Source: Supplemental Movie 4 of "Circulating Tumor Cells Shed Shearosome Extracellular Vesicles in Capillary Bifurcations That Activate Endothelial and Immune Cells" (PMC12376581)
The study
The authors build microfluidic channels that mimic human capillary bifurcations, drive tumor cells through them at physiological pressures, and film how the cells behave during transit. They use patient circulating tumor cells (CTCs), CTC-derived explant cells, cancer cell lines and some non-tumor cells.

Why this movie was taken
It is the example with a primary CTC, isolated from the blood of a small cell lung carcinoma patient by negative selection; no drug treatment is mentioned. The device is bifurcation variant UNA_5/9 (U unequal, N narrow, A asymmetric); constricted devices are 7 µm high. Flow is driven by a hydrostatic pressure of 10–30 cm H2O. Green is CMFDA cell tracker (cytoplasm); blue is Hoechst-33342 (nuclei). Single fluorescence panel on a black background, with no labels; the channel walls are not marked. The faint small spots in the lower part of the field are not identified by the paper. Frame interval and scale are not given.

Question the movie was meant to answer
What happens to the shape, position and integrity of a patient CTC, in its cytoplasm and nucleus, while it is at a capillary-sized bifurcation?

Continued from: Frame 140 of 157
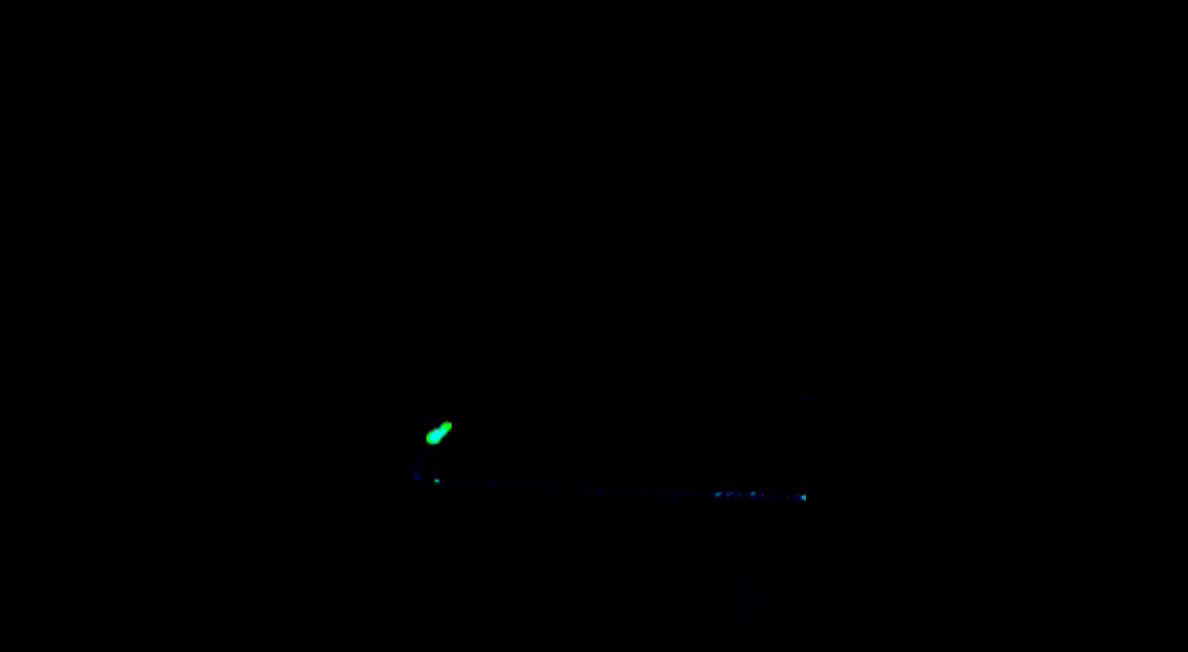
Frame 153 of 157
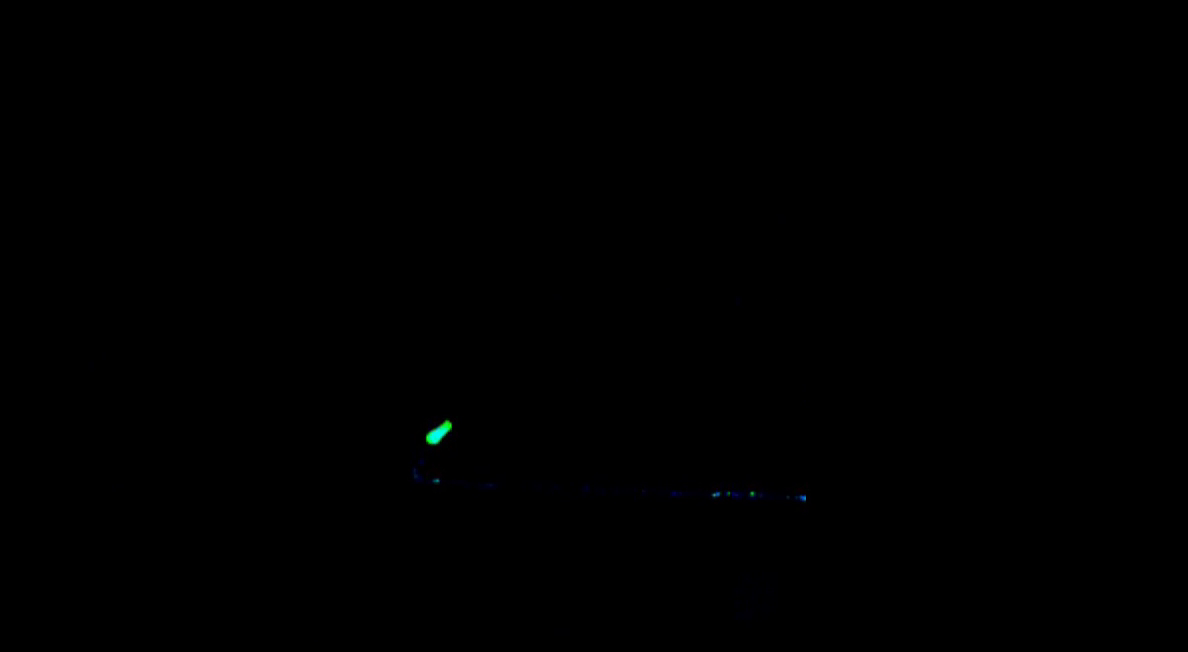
The nucleus-bearing body is still lodged at the same place, and it is not repeating the cycle of stretching and breaking. Its far end and its stump keep their positions, and no slow advance of the tip like the one that came before the first break has begun. The stump tip looks slightly fuller in the last image, no more than image flicker. The remaining cytoplasm may be too short, and too well supported by the nucleus, for flow to draw out another thread; fluid slipping past a slimmer body could also load it less.

Hoechst still fills the body and tapers toward the stump without clearly reaching its end, so the nucleus remains as elongated as at the start but shows no resolvable passage. Continued bright CMFDA again fits a resealed membrane. Shedding cytoplasm has so far changed the cell's size without freeing it; the nucleus as obstacle remains the likely reason, with wall adhesion not excluded.

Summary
A tumor cell in a capillary fork is pushed by flow and held by its nucleus, cortex and wall contact. This patient CTC was already bent into two lobes at frame 1: the larger held an elongated nucleus, the smaller only CMFDA-labelled cytoplasm. Faint spots that probably outline the fork put the whole cell in the angled branch, about one cell length past the corner, not draped across it. It stayed lodged with no clear change through about frame 74, over some fourteen separate images. From about 81 the tip of the anucleate lobe crept outward while the lobe kept its width, and by 105 it had drawn out into a neck while the far end of the body stayed put. The neck had parted by 110. By 116 a CMFDA-bright fragment without visible Hoechst lay about ten cell lengths away, and by 122 it had left the field. The nucleus-bearing body remained lodged through 153 with an unchanging short stump.

Flow probably drew soft cytoplasm along the branch until the neck pinched off, while the stiffer nucleus held the body back. Wall adhesion and active cortical contraction were not excluded. Each image is held for about six frames and the true interval is unknown, so rates cannot be given.

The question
The movie answers this partly, and most clearly for cell integrity. The CTC deforms, lodges and then divides into an anucleate fragment and a nucleus-bearing remnant: frames 81 to 98 show the creep, 105 the neck, 110 the gap, and 116 the departed fragment. The fragment takes about a fifth of the CMFDA, and both pieces together hold as much as the cell did before. In the study's example of lysis after shedding, by contrast, the cell loses most of its cytoplasmic dye (calcein, a different dye) while its Hoechst stays. This cell therefore sheds cytoplasm rather than visibly lysing. The nucleus keeps its elongated shape and does not advance by 153. The position in the fork remains inferred. The movie does not establish membrane resealing, nuclear envelope rupture (which capillary-sized constrictions cause in breast cells, PMC11208511), survival or how common shedding is.

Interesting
1. The neck failed abruptly after a long hold, but not without warning: the tip crept for several images first, faster toward the end. Slow weakening of the cortex and its membrane attachment could set a delayed breaking point, but a pressure change could too. Confidence is low. Record pressure at a known frame rate, and compare blebbistatin-treated cells.

2. Total CMFDA was conserved across the separation, which suggests the membrane closed at the break. Confidence is moderate, because some of the dye binds large proteins that leave slowly. Add an impermeant dye to the flow, vary calcium, and culture the remnant. In mouse lung, arriving tumor cells shed cytoplasmic fragments that immune cells engulf, so recovered fragments could be offered to macrophages.

3. Losing cytoplasm did not free the remnant, yet the fragment was swept away, so fluid probably slips past the body. The nucleus may set the size limit for passage (in a model of cancer cells in microchannels it limits whole-cell deformation, PMC10366299), while bypass flow lowers the push. In the study's MDA-MB 231 and CDX19 examples, cells draped over the fork draw back a limb after shedding and move on along the other branch; this CTC, apparently inside one branch, may lack that way out. Confidence is low to moderate; adhesion could also hold it, although this group's later protocol coats channels with albumin to prevent it (PMC13197843). Alter lamin A/C or chromatin compaction, test wall coatings, and track beads to map flow.

